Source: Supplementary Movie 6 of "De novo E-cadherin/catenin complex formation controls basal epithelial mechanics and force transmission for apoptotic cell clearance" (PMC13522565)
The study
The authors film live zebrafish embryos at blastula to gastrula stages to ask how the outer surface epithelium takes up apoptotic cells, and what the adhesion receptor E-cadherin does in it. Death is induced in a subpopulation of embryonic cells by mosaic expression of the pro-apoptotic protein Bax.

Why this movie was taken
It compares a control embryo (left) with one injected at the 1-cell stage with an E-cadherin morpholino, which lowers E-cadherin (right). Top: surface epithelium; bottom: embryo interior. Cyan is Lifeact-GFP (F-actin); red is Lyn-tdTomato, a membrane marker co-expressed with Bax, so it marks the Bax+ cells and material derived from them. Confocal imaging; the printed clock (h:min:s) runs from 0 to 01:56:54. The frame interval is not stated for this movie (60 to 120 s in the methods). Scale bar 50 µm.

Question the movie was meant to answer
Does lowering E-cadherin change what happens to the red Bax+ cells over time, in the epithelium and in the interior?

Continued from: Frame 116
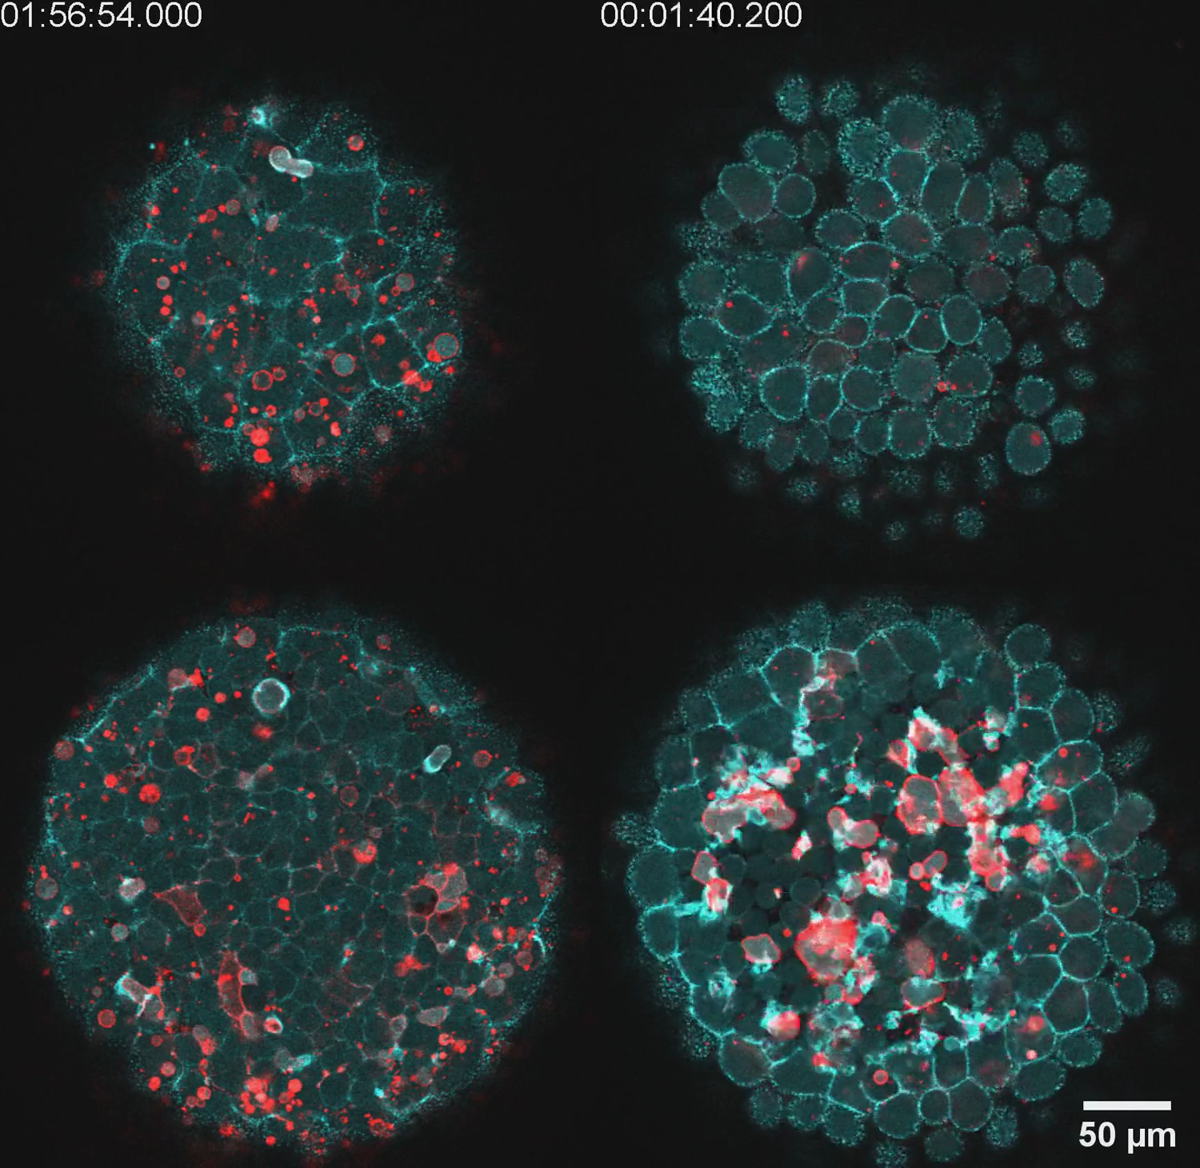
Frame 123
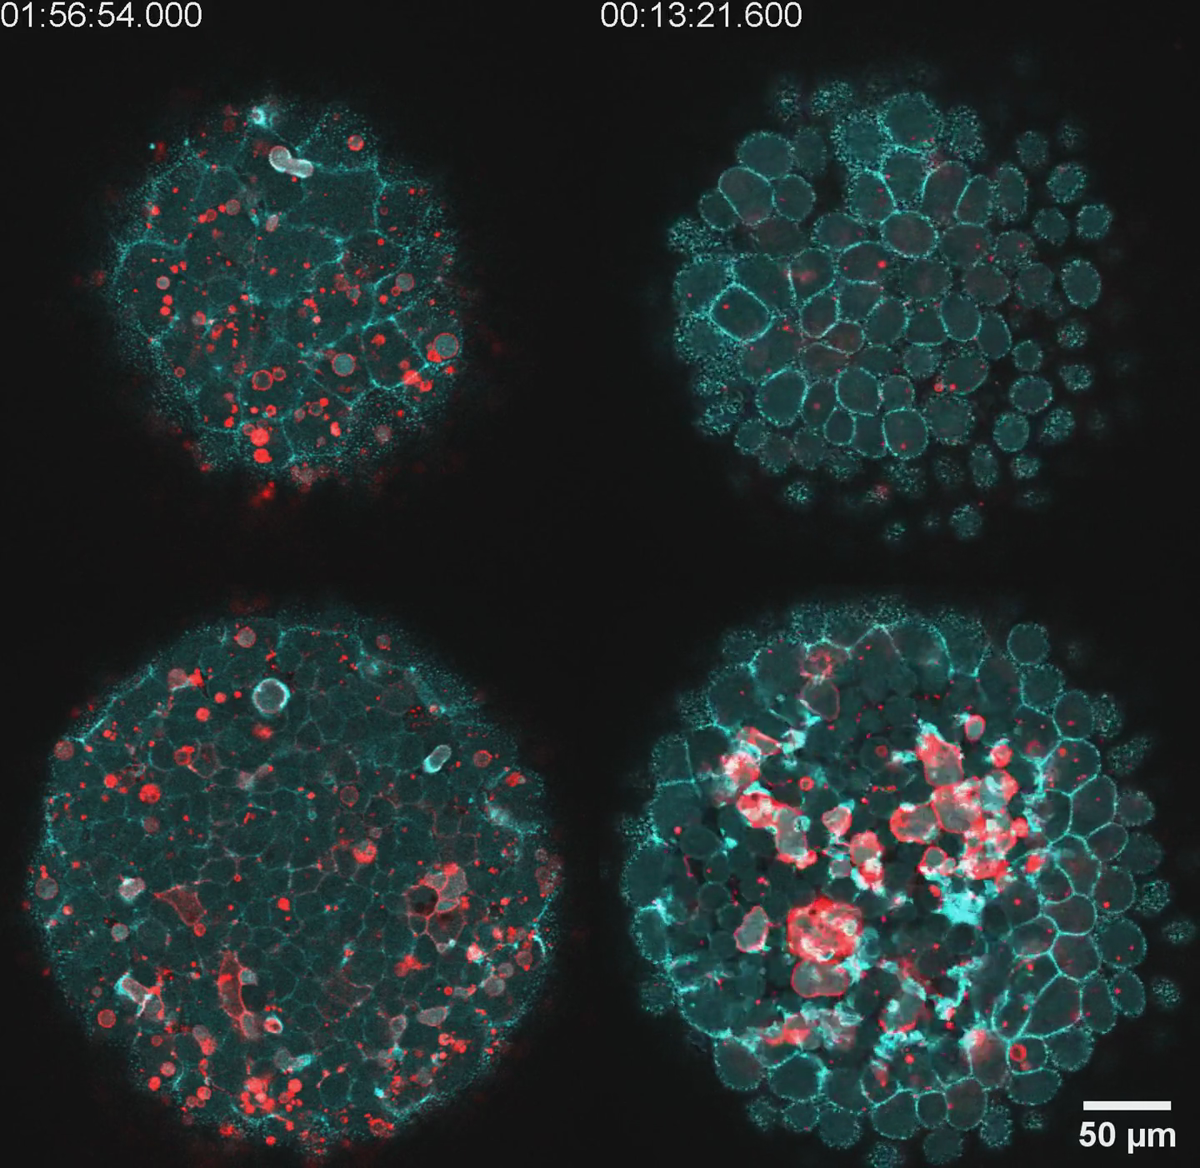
The knockdown interior keeps breaking up its Bax+ cells without visibly losing them. The large Lyn+ mass becomes a mulberry-like cluster of rounded lobes by about 7 minutes and then holds that form, consistent with continued blebbing. The elongated mass across from it resolves into a chain of smaller rounded bodies, so fragmentation or dispersal is more likely than stalled death.

The uptake machinery does not look absent. At about 10 minutes F-actin briefly encircles a small Lyn+ body, as a phagocytic cup would, but soon only a Lyn-poor patch remains; cargo leaving the plane is equally possible. Better evidence for uptake is a ring-shaped Lyn+ body that stays within a peripheral cell for about 7 minutes. A Lyn-negative F-actin fan also persists beside the remaining clumps, perhaps an epithelial arm of unknown origin.

Surface cells remain sparsely loaded. One becomes angular with strong F-actin borders, suggesting some contact tension survives. Thirteen minutes is too short to judge clearance.

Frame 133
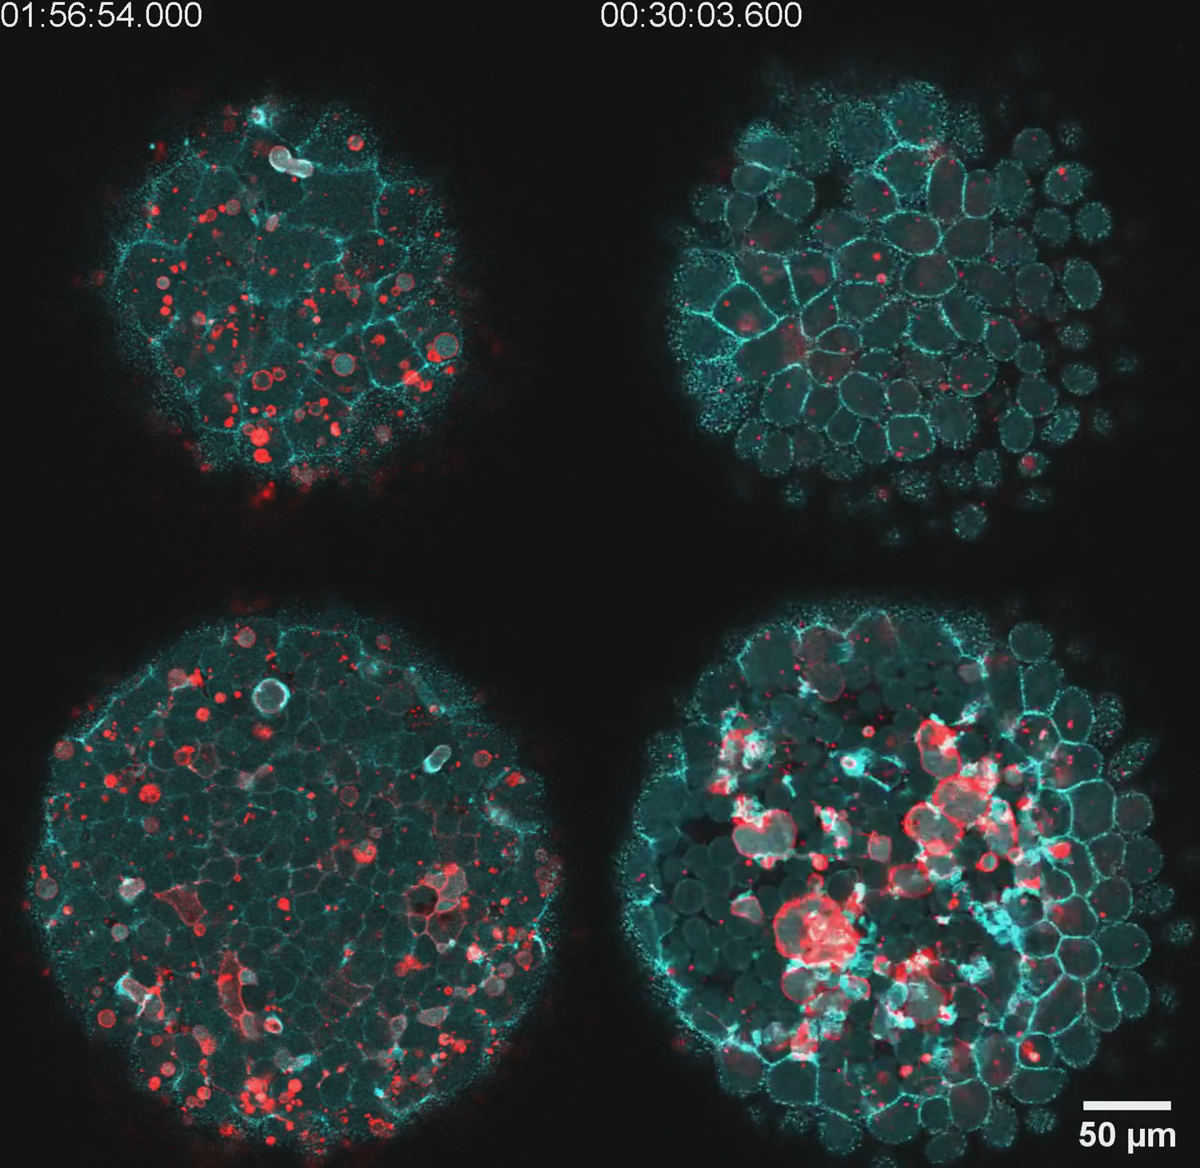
The knockdown is still not visibly emptying its interior. The large Lyn+ mass changes lobes but stays whole and in place, while Lyn+ cells above it and in the opposite cluster become smoother and rounder. Active fragmentation is therefore less general than I suggested: these may be slowly dying cells or aggregates too large to engulf whole.

Phagocytic capacity seems to survive in part. The ring-shaped Lyn+ body stays within its peripheral cell throughout, beside a second compact body, and becomes uneven at the end, consistent with retained phagosomal cargo. The Lyn-poor F-actin fan breaks into branches by about 22 minutes, then re-forms close to the inner faces of peripheral cells. That favours an epithelial arm, although its base remains untraced.

At the surface, an island of angular cells with straight F-actin borders expands, so residual adhesion or recovering tension probably draws neighbours together. Surface cells also begin to gain cargo: the small Lyn+ particles within their outlines nearly double in this interval. They are mostly smaller than the bodies the control held at 40 minutes, so the knockdown surface still carries much less material, though unequal starting death could also explain that.

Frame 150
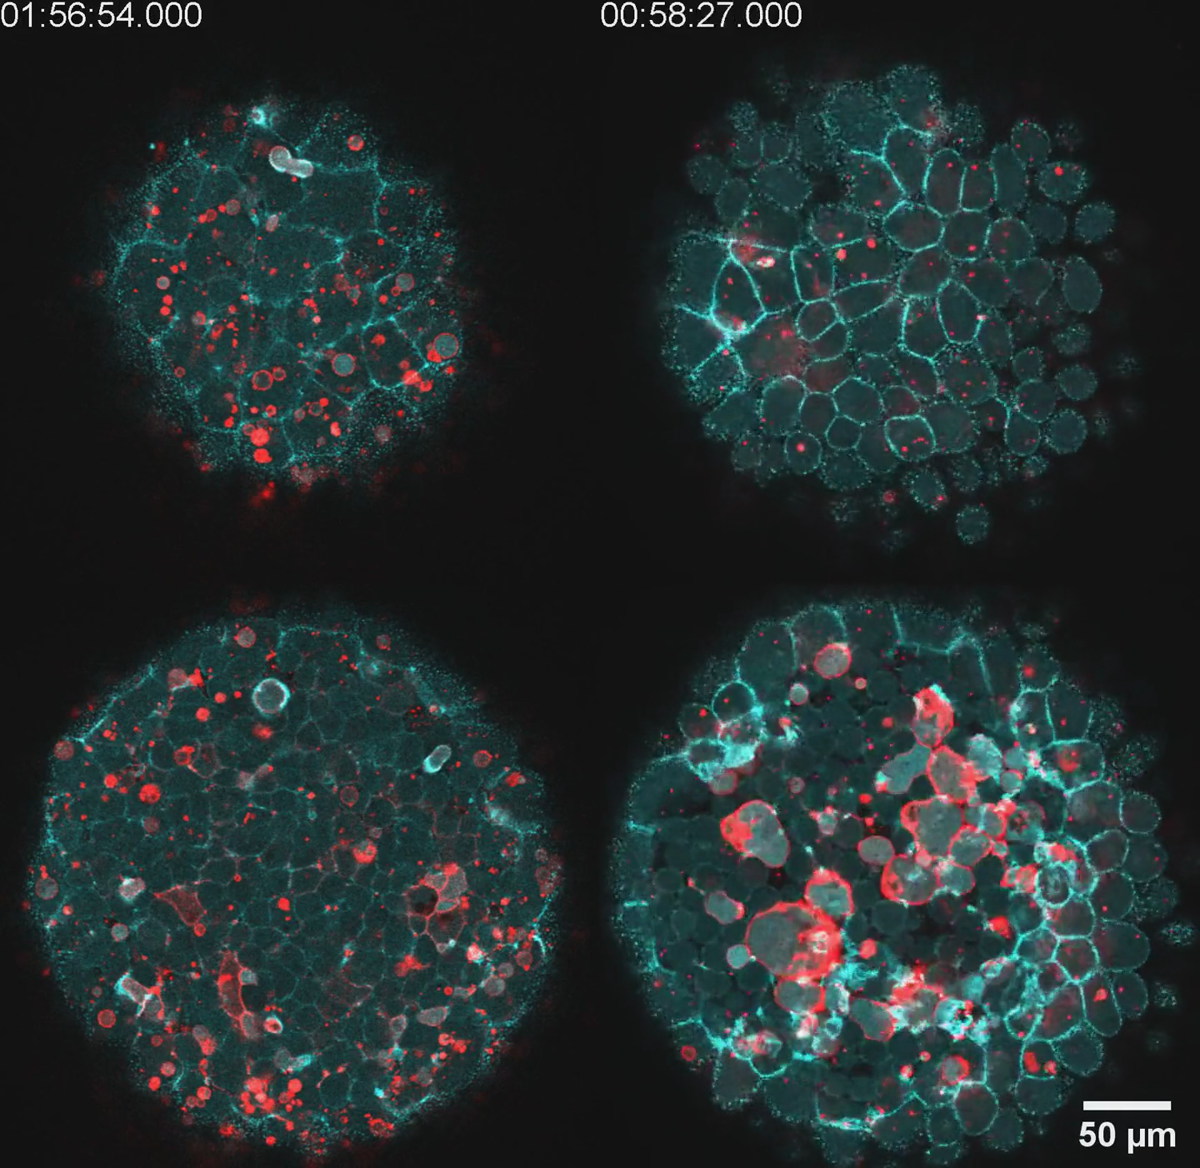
The knockdown interior is probably sorting its Lyn+ material by size: small F-actin-rich debris thins out centrally, while large Lyn+ cells stay. This qualifies my earlier statement that the interior was not visibly emptying, although fragments leaving the plane would look the same. The frilled mass gradually becomes a smooth-rimmed body with a granular side, about 50 µm across, and its neighbours also smooth out, so blebbing has subsided. The surrounding Lyn-negative deep cells are only about 13 µm wide; perhaps the large cells stopped dividing while others kept cleaving, or they are swelling or fusing.

F-actin networks increasingly line the inner faces of peripheral cells. One cluster on the less-loaded side loses much of its Lyn signal, and rounded F-actin-lined profiles appear late on the opposite side. Epithelial arms or cups could produce this, but dying-cell remnants are not excluded.

Uptake probably continues. Surface cells keep gaining small Lyn+ particles, and in the deeper plane the Lyn+ share of the outer 20 to 40 µm roughly doubles, though both start low and the surface still carries about half the control's material at this time. Some F-actin junctions straighten into a star-like vertex, suggesting locally strong tension despite lowered E-cadherin.

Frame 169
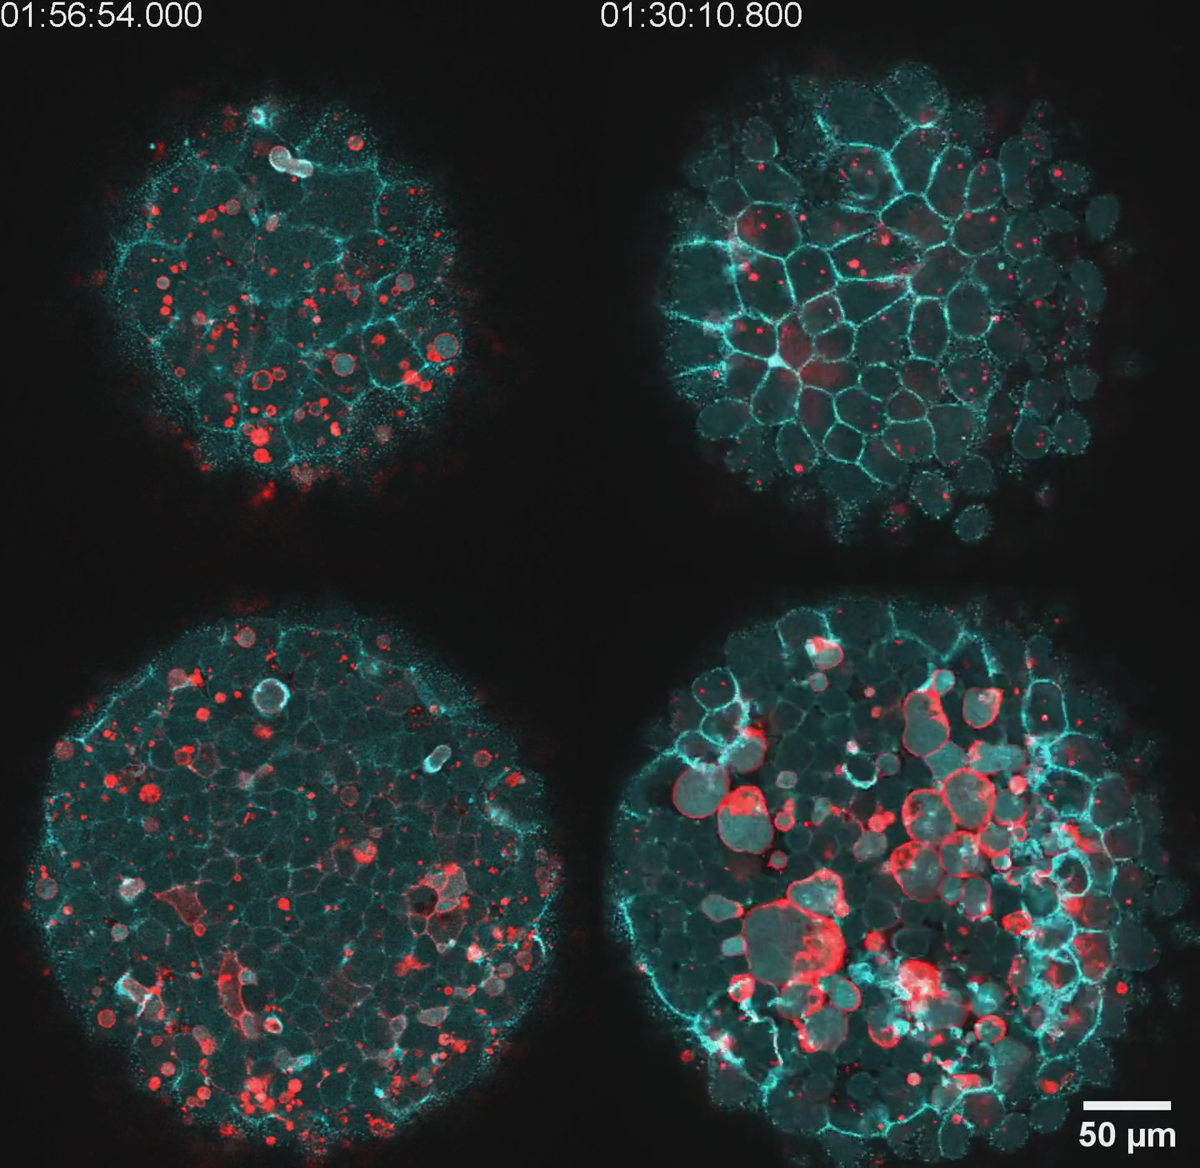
The knockdown interior still holds its large Lyn+ cells after 90 minutes, although cells at the periphery keep collecting smaller material. The largest body stays in place, and its neighbours become smooth, with Lyn concentrated in a granular cap on one side, perhaps compacted membrane or internal vesicles. Two more large Lyn+ cells come into view late near the periphery, probably by moving into the plane. Meanwhile, peripheral cells beside the most heavily loaded cluster fill with Lyn+ patches, consistent with uptake, though no cup is followed to closure.

From about 1:05 a thin thread links two Lyn+ bodies in the deep layer, and its F-actin brightens over the next ten minutes. It dips to the inner face of the peripheral cells and persists for nearly half an hour, one end capped with F-actin on a Lyn+ body. The thread carries Lyn along with F-actin, much like the control's wavy strand at 40 minutes, so it may be a tether drawn out of Bax+ cells; an epithelial arm coated in their membrane is the alternative. Nearby, F-actin rings and curls also enclose Lyn-negative profiles, so such actin does not by itself mark engulfment.

At the surface, straight F-actin borders link more cells, and a bright new vertex forms, suggesting recovering tension or adhesion. Outer cells on one side remain domed, and particle load rises only slowly.

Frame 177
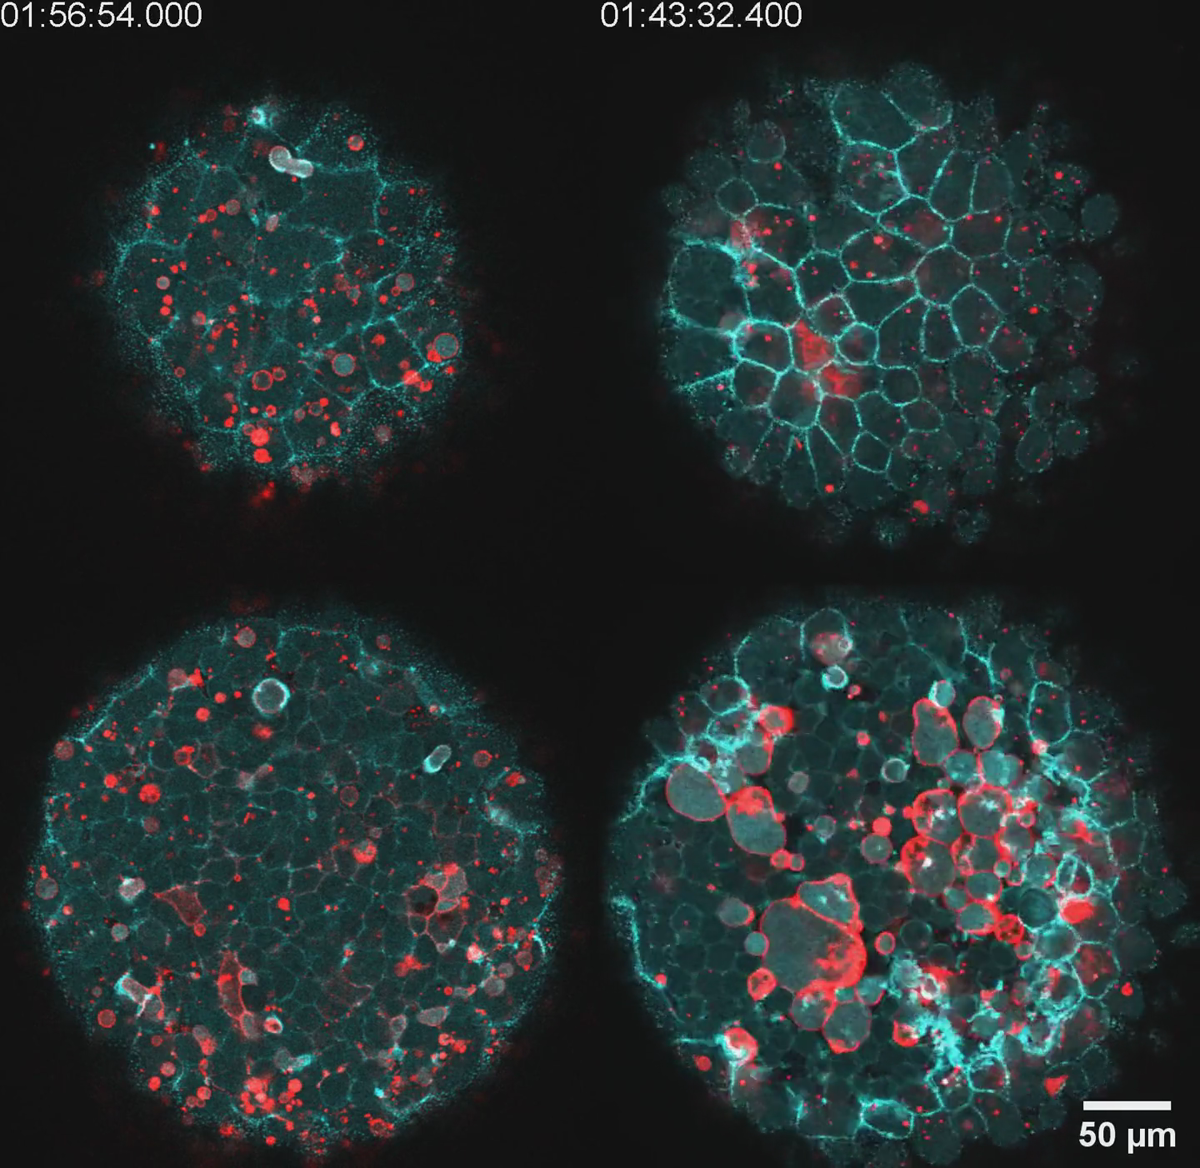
The knockdown periphery is still remodelling actin around Bax+ material, but the large Lyn+ cells remain. A compact, F-actin-rich Lyn+ mass in the deep layer shrinks over about ten minutes, while an F-actin network spreads where it lay, next to the peripheral cells. Those cells may be breaking it up and taking it in, though dispersal or movement out of plane would look similar. On the opposite side, the Lyn-carrying strand fades within about five minutes. The Lyn+ body at its end keeps its F-actin cap and stays in the deep layer, so the strand did not pull its cargo to the epithelium. A different Lyn+ body, already beside the peripheral cells, becomes rounder and brighter against dense F-actin, a possible uptake site. A Lyn+ body inside another peripheral cell dims and becomes granular, perhaps through digestion or defocus.

The largest cell keeps its granular cap, and neighbours in the main cluster develop bright internal F-actin patches, so they are still reorganising internally.

At the surface, the bright vertex fades into ordinary junctions, so its tension was probably transient. Diffuse Lyn signal brightens strongly within two neighbouring cell outlines, perhaps cargo below focus, while discrete particles increase slowly.

